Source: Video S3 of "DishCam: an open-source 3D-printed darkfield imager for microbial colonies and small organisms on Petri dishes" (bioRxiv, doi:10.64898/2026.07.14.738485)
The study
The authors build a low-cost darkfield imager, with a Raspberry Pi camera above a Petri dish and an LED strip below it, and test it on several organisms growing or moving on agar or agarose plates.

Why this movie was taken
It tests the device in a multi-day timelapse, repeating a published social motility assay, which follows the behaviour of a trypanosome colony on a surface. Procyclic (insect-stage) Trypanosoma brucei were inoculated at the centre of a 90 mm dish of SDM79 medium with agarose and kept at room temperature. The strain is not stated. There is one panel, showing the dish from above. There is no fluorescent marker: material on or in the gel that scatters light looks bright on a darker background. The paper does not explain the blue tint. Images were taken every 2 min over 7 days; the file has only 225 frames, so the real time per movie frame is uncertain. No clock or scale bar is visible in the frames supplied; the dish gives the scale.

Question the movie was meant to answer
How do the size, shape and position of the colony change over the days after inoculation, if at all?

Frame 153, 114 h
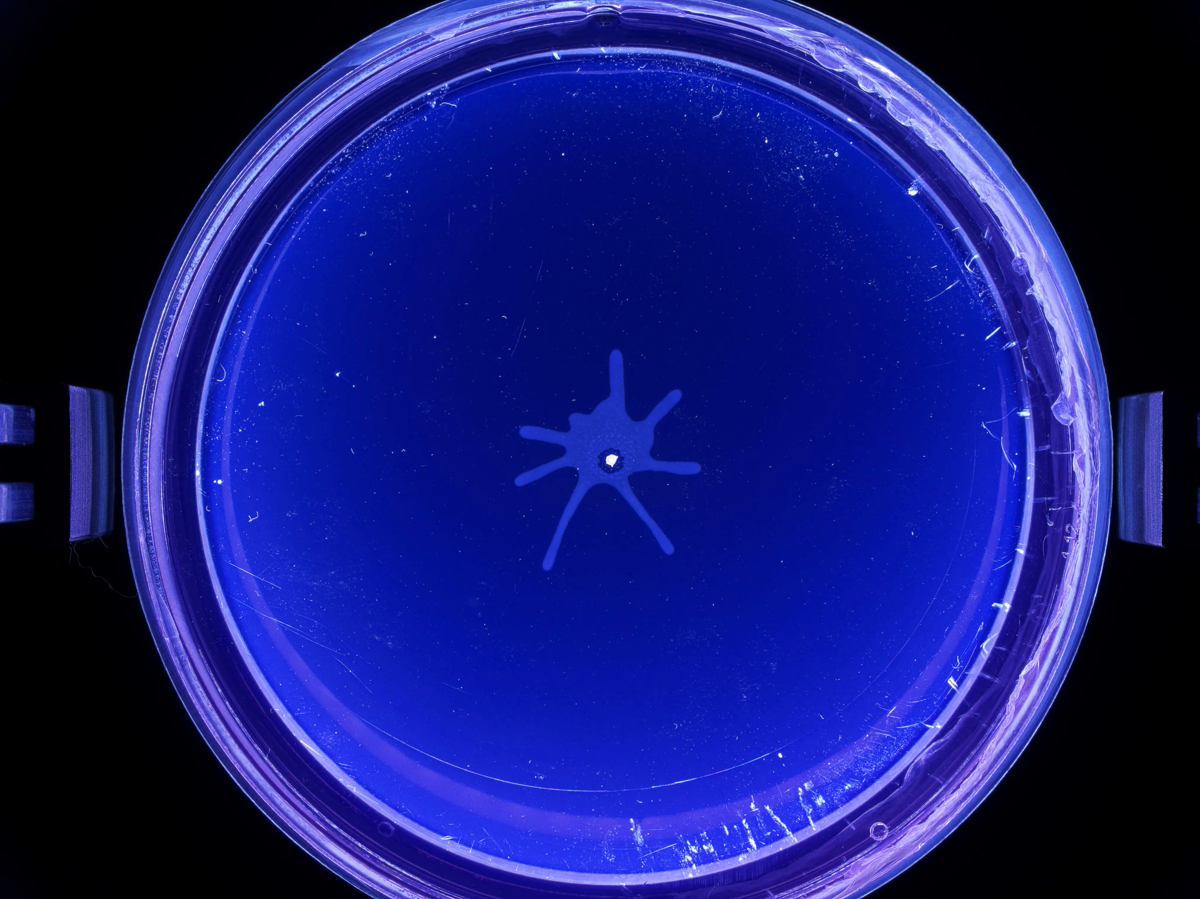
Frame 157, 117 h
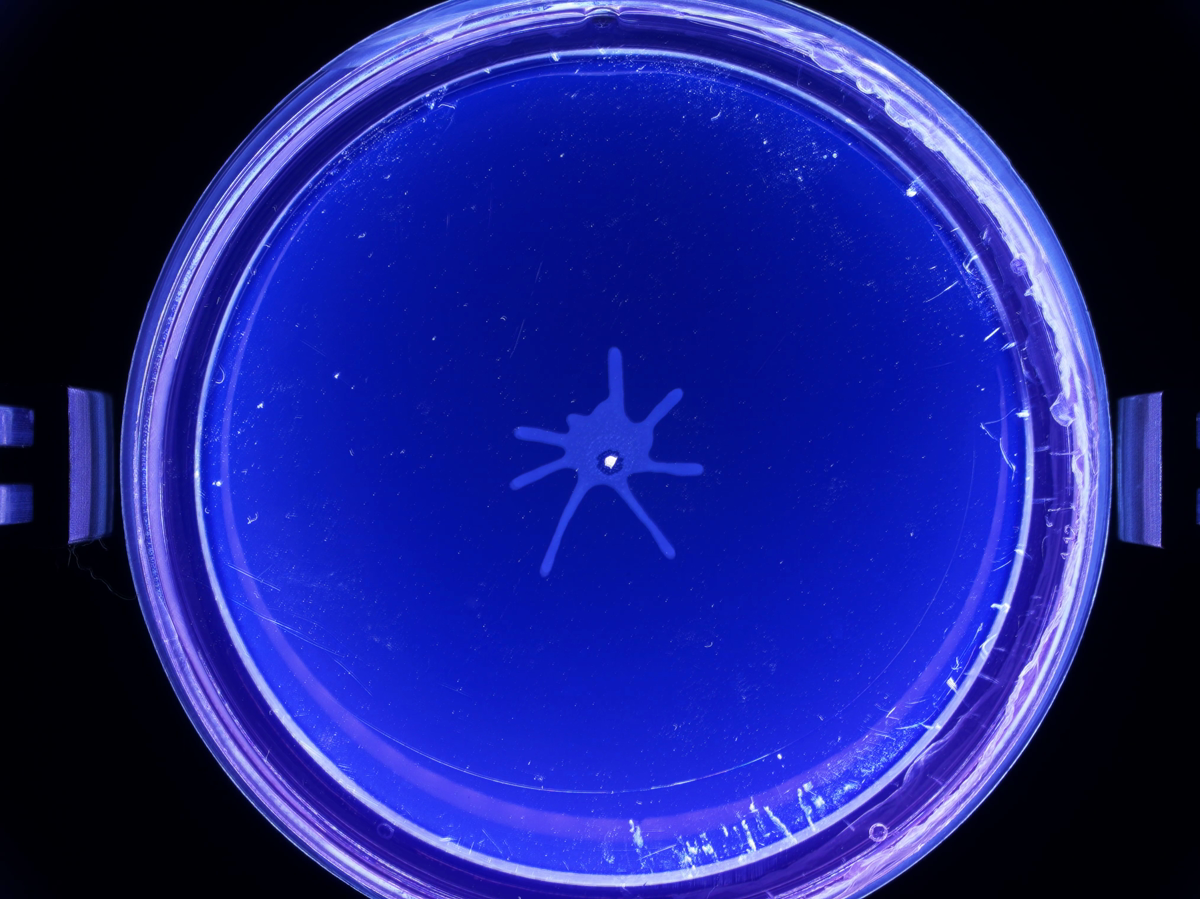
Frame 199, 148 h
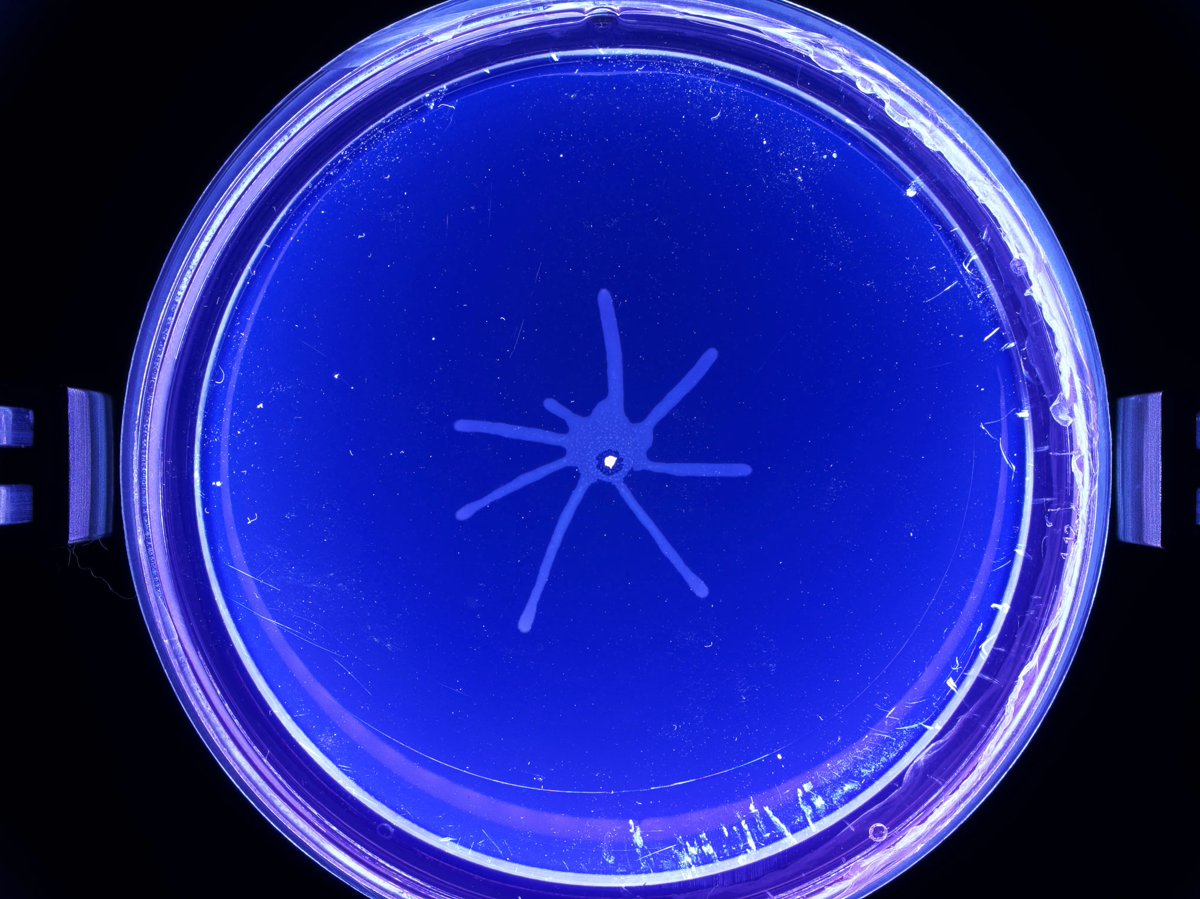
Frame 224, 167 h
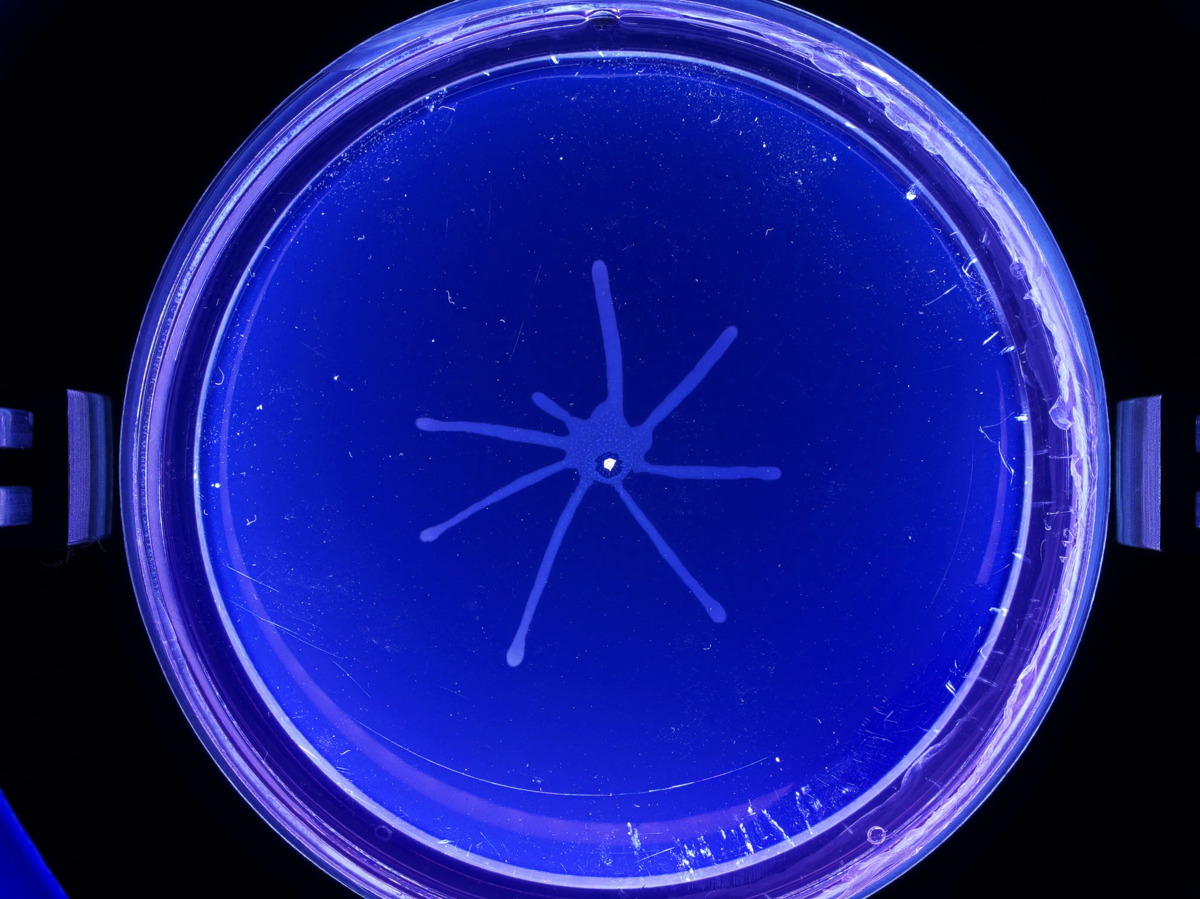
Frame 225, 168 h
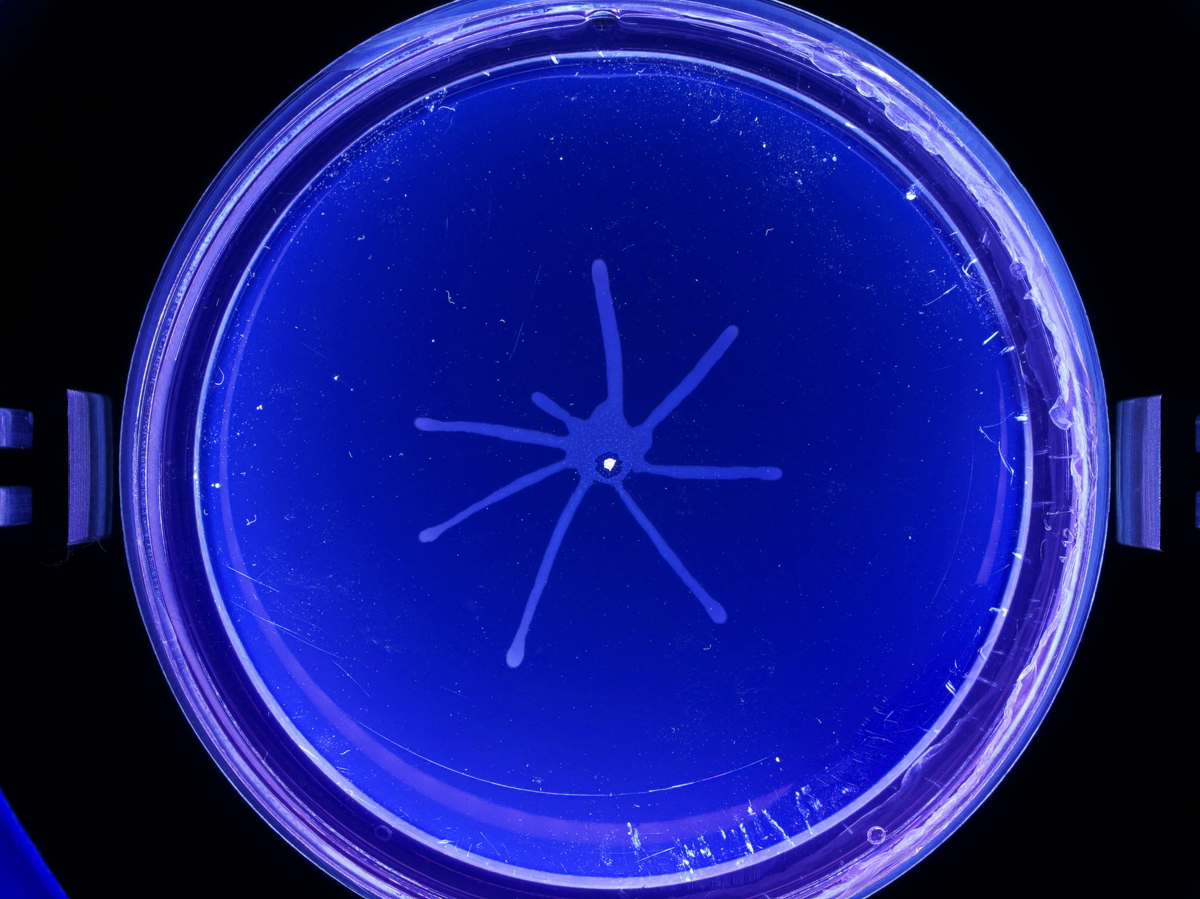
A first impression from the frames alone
The late eighth arm fills the widest angular gap and restores near-regular spacing. Seen: just before the eighth arm grows, the gap between the upper and upper left-flank arms is the widest around the colony. By eye on the last frame it is roughly 80 degrees, against about 55 degrees for the gap between the two leading lower arms and about 50 degrees for most others. Only the close left-flank pair is tighter, at about 30 degrees. The eighth arm divides this gap, leaving most neighbours about 45-55 degrees apart. My notes compared gaps by tip separation and called the empty gap between the leading arms similarly wide. By angle it is clearly narrower, so its emptiness needs no extra explanation. Inference: a threshold of open angle or of cleared inhibitor, such as acid or nutrient depletion, may decide where a dormant site is released. Established: other assays report pH-linked avoidance between projections. One event in one dish cannot establish a threshold.

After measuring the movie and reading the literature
Late trypanosome arm grows in the widest gap
In one dish, the last arm of a trypanosome colony grew in its widest gap, but its bud dated from the time the other arms began, it ended up crowded against a neighbour, and open space did not predict which arms grew.

The test that the interpretation most needs, replicate colonies, cannot be run: this is one late arm in one dish. Two tests that could be run came out against it.

A procyclic Trypanosoma brucei colony spreads as a disc and then sends out arms. Seven grew early and an eighth, at the upper left, grew late. The first reader said it filled the widest gap and restored regular spacing, perhaps released by open angle or a cleared inhibitor.

The position holds. At frame 157 the gap was 86 degrees about the body centre, against 57 for the next, and it was widest for all 195 trial centres. At the arm bases it was 74 px against at most 45. From the inoculum the margin is smaller, 74 against 64 degrees, and by tip distance it ties with the lower gap.

The spacing claim fails. The arm split its gap 52 to 28 degrees, and 28 became the colony's tightest angle. Gap variation changed only from 0.27 to 0.21, or from 0.24 to 0.22 about the inoculum.

The arm's history changes the reading. Its bump was there by frame 74, soon after the other late-forming bumps. It was nearly static from frame 96 to 120 and then rose gradually to about half its neighbours' pace. All arms also sped up near frame 158. Meanwhile the gap angle fell from about 94 to 86 degrees, so no angle threshold was crossed; tip distance and base arc did rise, so a distance rule or cleared inhibitor remains untested.

Room does not predict growth. Across eight arms, growth over frames 96-157 had no relation to the nearest-neighbour angle (rho -0.17, p 0.69). Two arms only 30 degrees apart grew 43 and 46 px, while the roomier eighth grew 13. One contrast points the other way: a second bump, with neighbours at 22 and 24 degrees, never grew. That is one of two lagging bumps, and chance alone would put a random site in the widest gap at least a fifth of the time.

The simplest account is that this early site lagged, leaving a wide gap, and grew later. Why it lagged is unknown; density, pH and nutrient were not measured.

The paper shows the arm in Fig. 5F and Fig. S1A but I found no description of it. Regular spacing, with local acidification as its explanation, is in print (PMC8807625). What remains is a single record of a lagging bump that grew late, of modest interest without replicates.

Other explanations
(1) Neighbour suppression eased by room (about 20%). For: 1 of 2 lagging bumps grew, the one with nearest neighbours 34 and 60 deg away; the one that stayed has neighbours at 22 and 24 deg. Against: the left-flank pair, only 30 deg apart, grew 43 and 46 px over frames 96-157 while the roomier eighth grew 13 px; including the stub gives rho 0.57, p 0.11.
(2) Chance position (about 15%): a random edge site lands in the widest gap with probability 0.20-0.26, or 0.24-0.60 with 10-20 deg exclusion. Not excluded by one event.
(3) Front order: earliest bumps at the lower edge and latest at the upper left. Can cause the lag in the best explanation; one colony only.
(4) General speed-up: all arms go from about 0.8 to 1.2 px per frame near frame 158, from temperature, drying or missing frames. Explains part of take-off; the relative increment also rises from about 0.1 to 0.5.
(5) Open-angle threshold (under 5%): no rise in angle before take-off. Cleared-inhibitor threshold (about 5%): not measured.
(6) Artefact: rejected; arm is plain in raw frames and Fig. S1A.

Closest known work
Nearest, opened: PMC8807625 (Shaw 2022; passages and discussion): 'regularly spaced projections', and local acidification 'can also explain the spacing between projections emanating from the same parasite colony'. Same: spacing by self-made gradients. Differs: no lagging site in the passages read. What is left as new is only the record of one early bump that lagged and then grew, beside one that did not.
PMC2813273 (opened in passages; Oberholzer 2010): clusters around the perimeter precede symmetrical arrays, median 13 projections. Same: sites set before outgrowth.
PMC4214818 (opened in passages; Imhof 2014): onset depends on cell number; avoidance between communities.
PMC11653114 (opened in passages; Kuhn 2024): circular then finger phase; angular metric; no per-gap analysis seen.
PMC13489481 (opened in passages; agent-based model): regular fingers from a diffusing signal, branching and merging at higher diffusion.
PMC4683075 (opened in passages; review): radial projections.
PMC8073002 (abstract opening only): branching in P. aeruginosa.
PMC3935381: not available.

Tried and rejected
Went against the gap idea: room versus growth across eight arms, frames 96-157, 96-225 and 157-225: rho with nearest-neighbour angle -0.17, -0.33, -0.24, all p above 0.4; adding the stub gives 0.57, 0.52 at best, p 0.11-0.17, driven by that one site. Initial radius predicts no better (rho 0.31-0.43 for arms). Angle before take-off falls or is flat. Tip distance gives a tie with the lower gap.
Withdrawn after re-checking: that the bump was never dormant (part of its radial growth was the whole edge advancing; height was nearly static at frames 96-120); and that its lower gap is tightest by every measure (true by angle only).
Whether earlier arms also started in the widest gap could not be decided, since bumps appear in groups. A faint shoulder near 100 deg, also in the wide gap, has almost no curvature; if counted as a stub, the wide gap also holds one that failed. A check failed on an argument and was rerun as a check.

